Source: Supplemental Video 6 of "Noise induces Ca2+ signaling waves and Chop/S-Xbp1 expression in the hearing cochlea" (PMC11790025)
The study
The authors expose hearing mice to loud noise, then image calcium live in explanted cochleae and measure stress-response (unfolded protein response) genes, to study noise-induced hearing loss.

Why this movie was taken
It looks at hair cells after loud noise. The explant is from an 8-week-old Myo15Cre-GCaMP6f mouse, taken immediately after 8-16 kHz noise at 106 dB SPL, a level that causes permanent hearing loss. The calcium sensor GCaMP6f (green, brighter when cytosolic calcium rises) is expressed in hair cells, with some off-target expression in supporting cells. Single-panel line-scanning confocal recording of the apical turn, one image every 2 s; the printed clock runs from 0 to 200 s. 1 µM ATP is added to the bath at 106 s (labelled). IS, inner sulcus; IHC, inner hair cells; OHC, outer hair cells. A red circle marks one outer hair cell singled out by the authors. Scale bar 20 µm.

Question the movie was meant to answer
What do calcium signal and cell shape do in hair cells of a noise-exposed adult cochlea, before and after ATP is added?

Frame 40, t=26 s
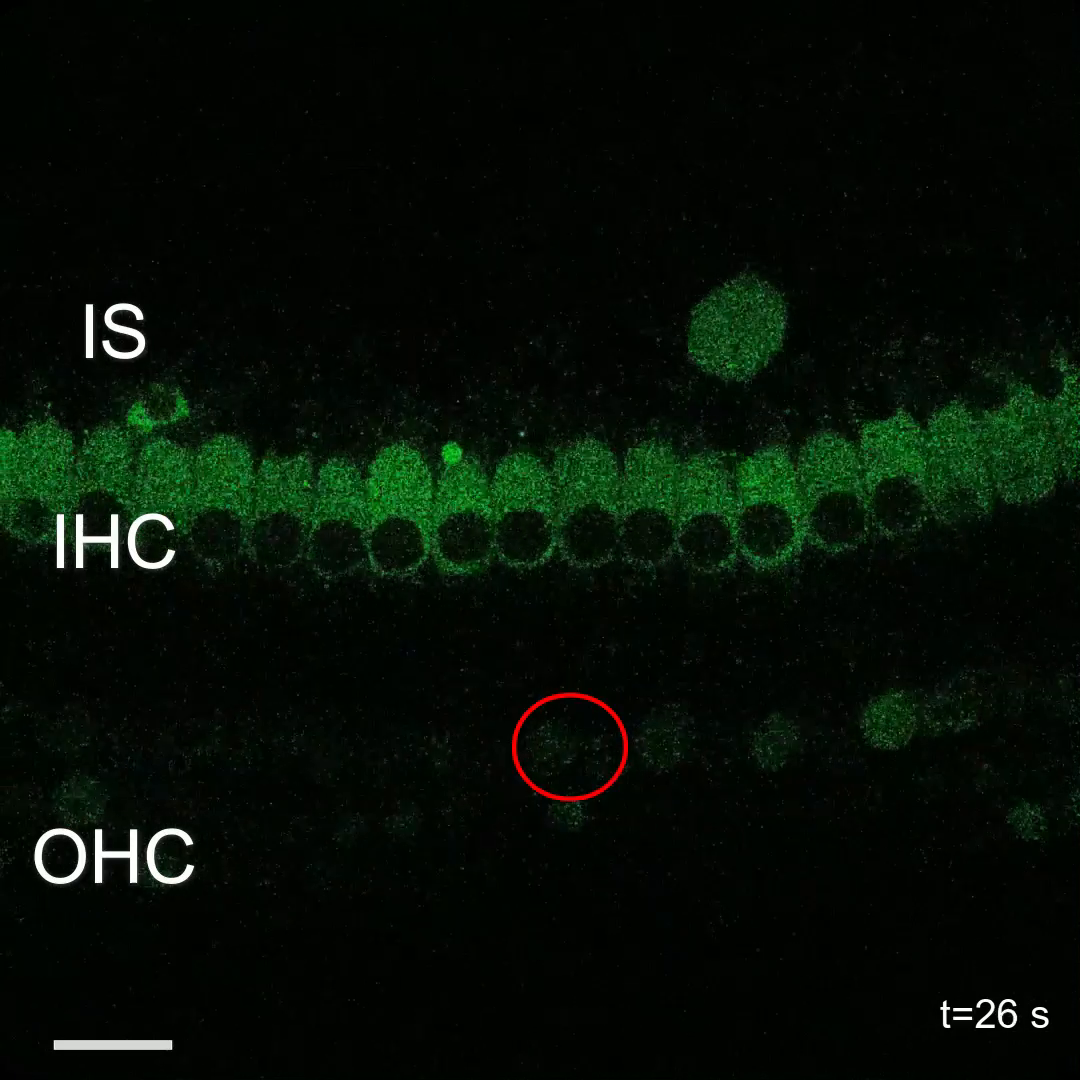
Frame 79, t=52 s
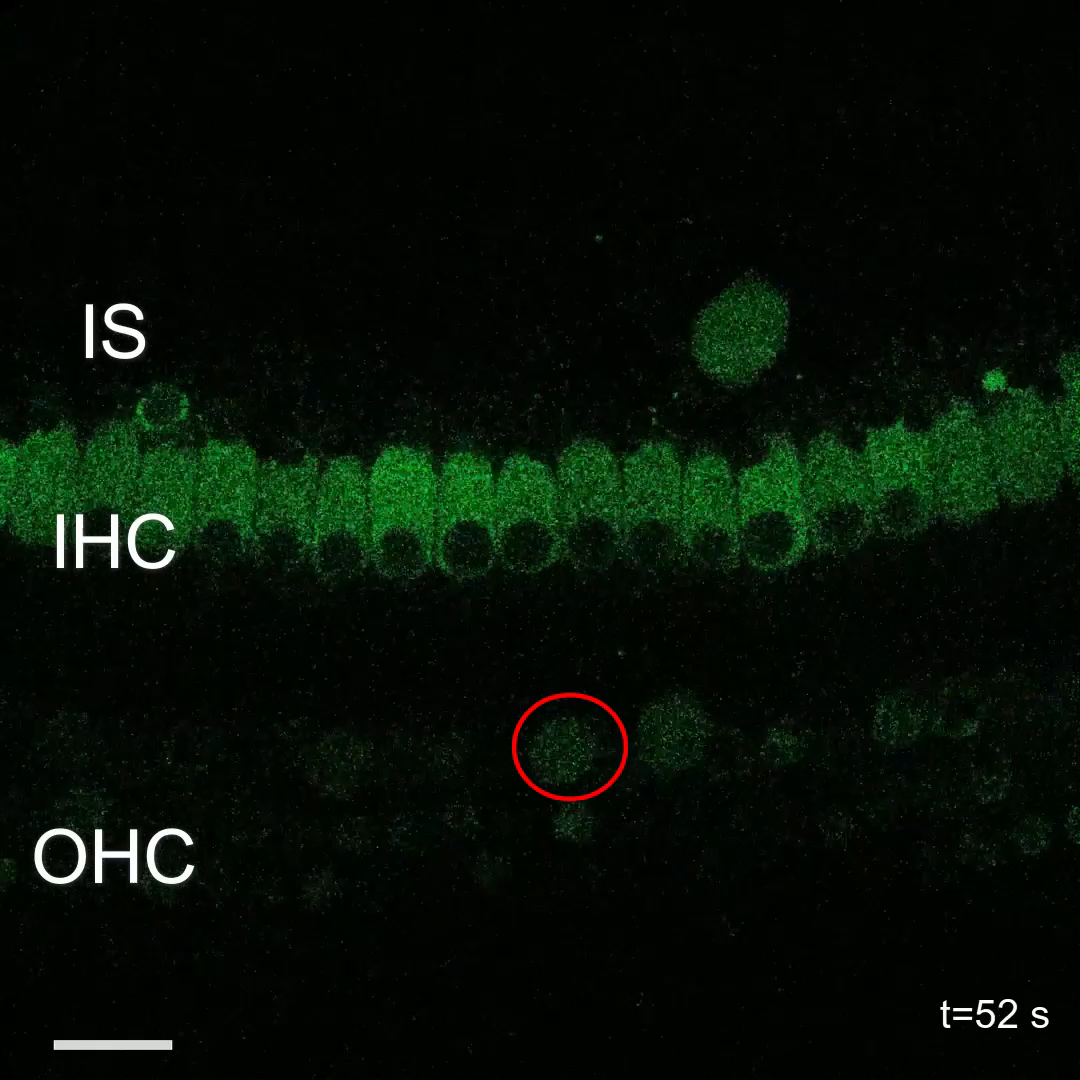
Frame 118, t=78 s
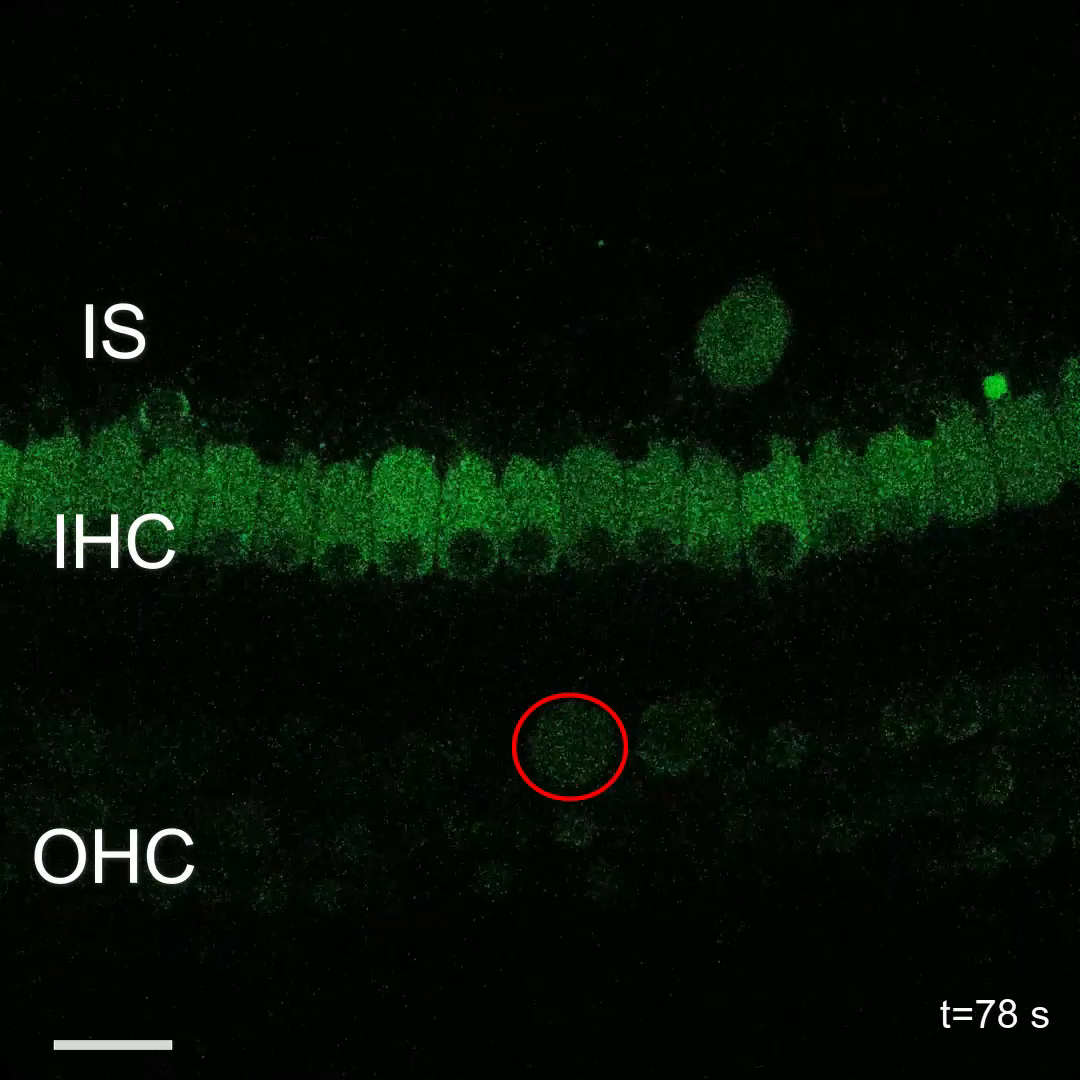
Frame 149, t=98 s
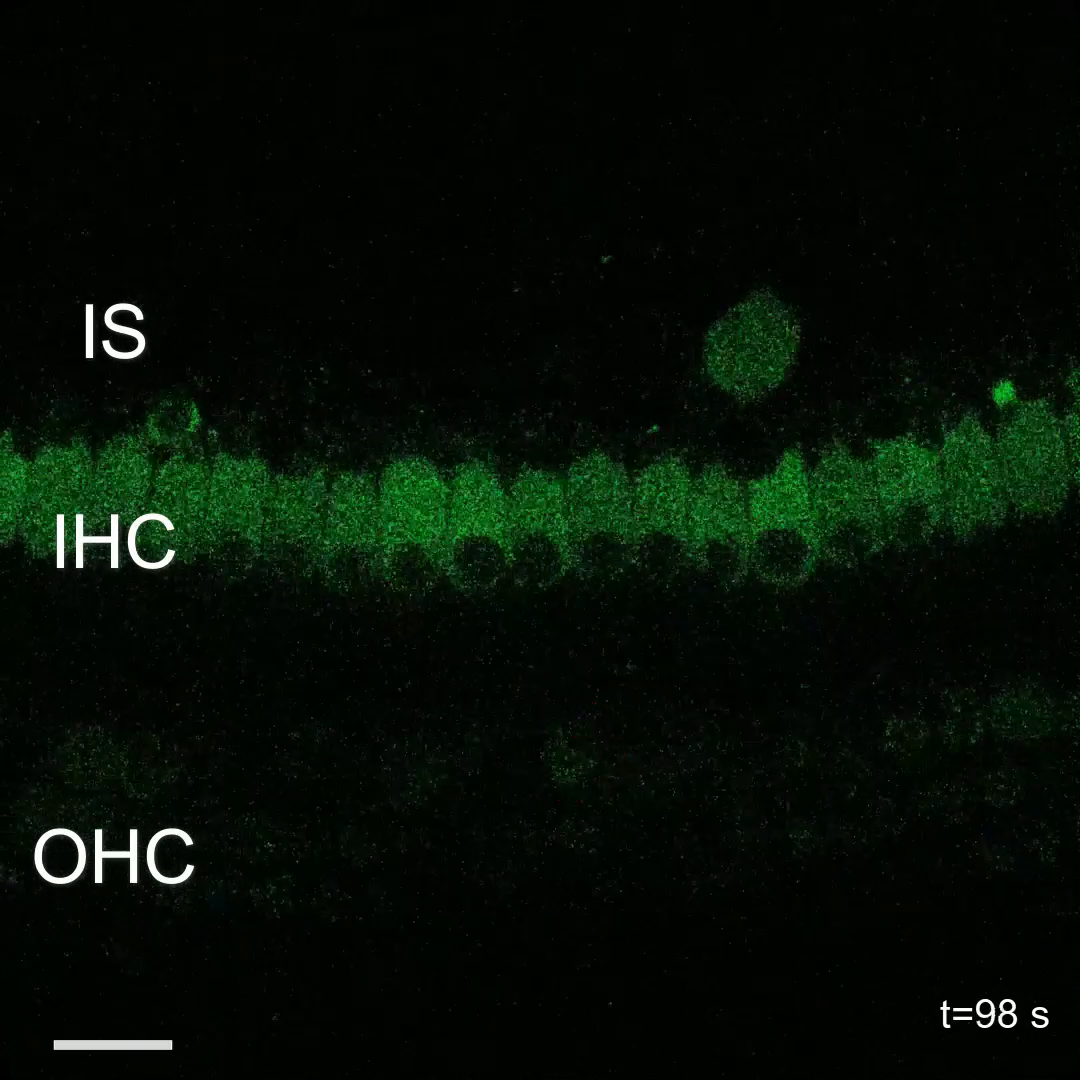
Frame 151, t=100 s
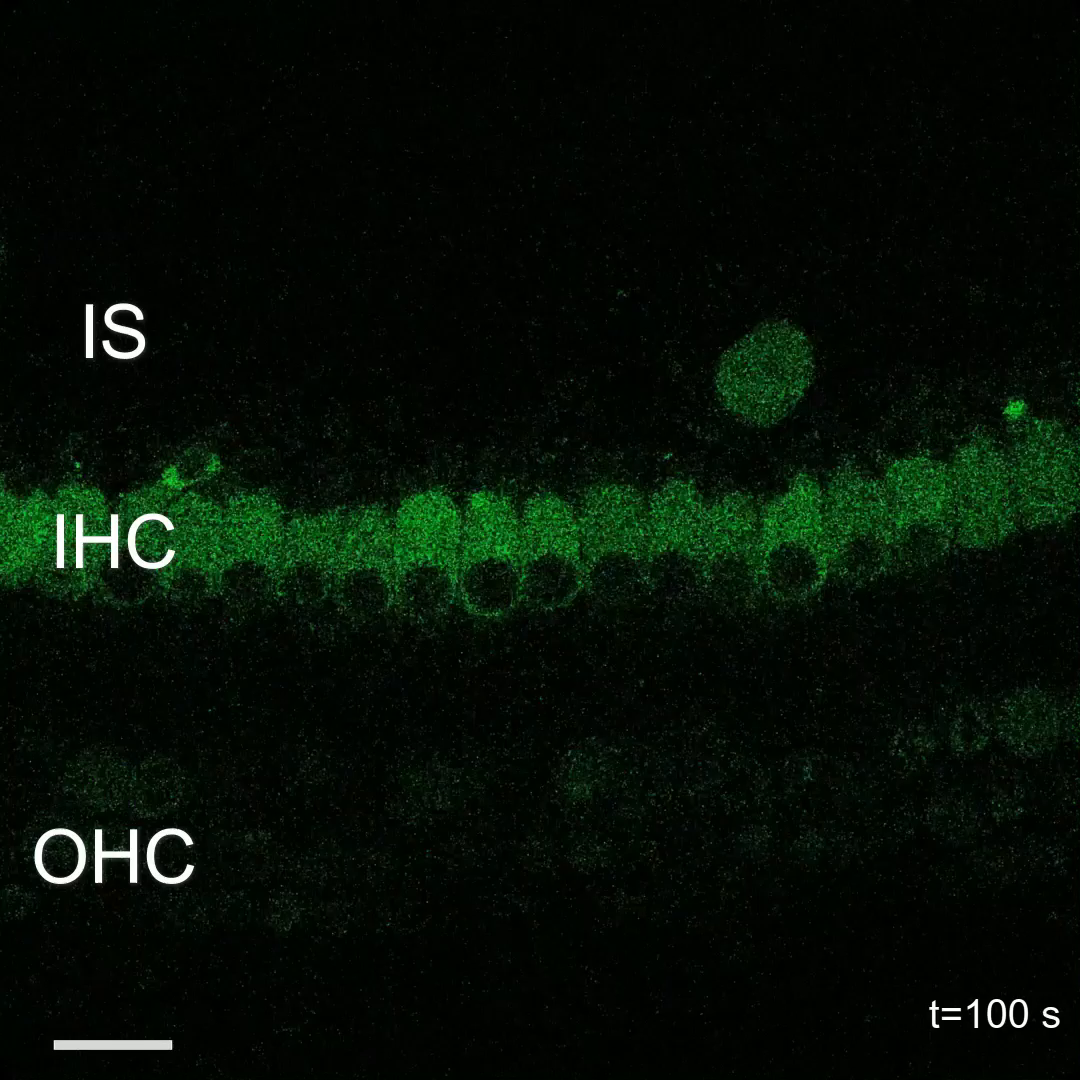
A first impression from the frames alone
One outer hair cell raises its calcium signal and enlarges together before ATP, then shrinks to a faint profile without a terminal flash. Seen: the circled cell is barely detectable near 10-26 s and brightens about threefold by 44 s. It stays bright while its profile widens to about 14 µm by 72-80 s, then narrows to about 8 µm and nearly disappears by 98 s, all without added ATP. Established: water entry alone dilutes a cytosolic sensor, so a cell that widens without dimming needs calcium to rise or stay high. Inference: a noise-damaged membrane, transduction channel or ion pump may be admitting calcium and water together for tens of seconds. The ending is the unusual part: membrane failure should give a calcium flash and then sensor loss, and no flash is seen at 2 s sampling. Quiet emptying, volume recovery with falling calcium, or the optical section leaving a rounded cell all remain open. The inner hair cell nuclei blur and return over the same period, so depth drift is a serious rival.

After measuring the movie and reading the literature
A noise-damaged hair cell brightens, swells, then fades
After loud noise, one sensory hair cell slowly brightened, widened and then faded; the paper already reports this as calcium rise with swelling and death, but shifting focus means neither the full swelling nor the death is proven by the movie.

What cannot be known comes first: this is a single optical section with no reference dye, z-stack or viability marker, and the only noise-exposed hair-cell movie of the paper. Volume, the route of calcium entry and death are therefore untested.

The described event is there in the one circled cell. Its signal rises about threefold, mainly between 20 and 48 s, while its section is still 8-10 µm wide; the section then reaches about 14 µm near 80 s and shrinks to 9 µm or less by 96 s. There is no flash, although another cell's one-frame jump shows that a flash would be seen. All five tracked first-row cells fade, but only two of five widen markedly, and only the circled one largely keeps its brightness while doing so. In neighbour B brightness falls by more than half as width reaches its maximum, which goes against a general rule of calcium and water entering together.

The brightening is the firmer half. From 20 to 50 s the inner hair cell nuclei, my gauge of depth, hardly change, while the cell brightens 2.4-fold and widens from 8.3 to 10.8 µm; the outer hair cell just below barely brightens. The late widening is weaker. It coincides with blurring of those nuclei, and that second-row cell widens in step too, from 5.5 to 7.7 µm (Spearman with the focus index 0.89, against 0.83 for the circled cell). My first reading of that neighbour as stable was wrong. A larger focus excursion after ATP did not restore the bright disc, but the explant had also moved sideways. I give rise plus real swelling about 50%, and a moving plane through already rounded cells about 35%.

The ending is open. A cell-sized profile, brighter than before the event, lies at the same registered place until 200 s. It may be the same cell, a remnant, or a neighbour coming into the plane.

The unexposed adult explant looked steadier before ATP, 3 of 81 sites against 25 of 42, though its gain differs and after ATP 17 of 77 sites passed the same threshold.

The source paper already has the finding: 13 of 80 outer hair cells with slow transients, swelling and fragmentation, plotted in Figure 7C-F, with this very cell named in the video legend. Its authors concede that death was not ascertained. What remains is a caution about focus and about calling the end death.

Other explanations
1) Focal plane moving through cells already rounded at different depths: about 35%. FOR: the width correlations above, including the second-row neighbour; nuclei blur as the disc peaks; xy drift of 17 and 12 px by 96 s; disc-to-ring change resembles a section reaching the nucleus; after ATP the circled site's signal falls when the index rises (rho -0.83) and another first-row cell brightens with it (0.64). AGAINST: brightening at nearly constant index without its second-row neighbour; a larger excursion (index 0.70) does not bring back the bright 14 µm disc, although the lateral jump may have changed the tilt.
2) Swelling without calcium change: about 7%. Brightness rises before most widening, against it.
3) Noise, display, repeats or bleaching: under 3%; the change runs through more than 30 independent frames and reverses.
4) Other: about 5%.
For the ending: rupture with sensor loss, recovery, fragmentation with a nucleated remnant, and plane change are all unresolved.

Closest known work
PMC11790025 (source, opened): the same cell and event, same calcium-plus-swelling claim; differs in calling the end fragmentation and death. Left as new: only the caution that focus shifts with width and that a profile remains. PMC5154517 (opened): nearest other paper; gerbil explants in loud sound, slow calcium changes in outer hair cells in some preparations, and outer hair cell death preceding calcium waves; no swelling in passages read. PMC13375952 (opened): ATP and loud sound in guinea pig, not this event. PMC3703319 and PMC22763: tried, not in the open collection, so known only as cited references.

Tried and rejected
Withdrawn on recheck: that the second-row neighbour keeps its width (it widens 5.5 to 7.7 µm with the focus index); that brightness is fully held throughout widening (falls about 10% in the circled cell from 60 to 78 s, over 60% in B); and an ordered wave at about 1 µm/s (5 selected cells peak right to left, a check, but a cell at x=335 at 46 s and one at the far right after 84 s break the order). Also dropped: negative index correlations of C-E as evidence against drift, since a tilted plane could give them. Cell C after 84 s is contaminated by the yellow overlay; widths in E after about 40 s and in Video 3 fail on rings.

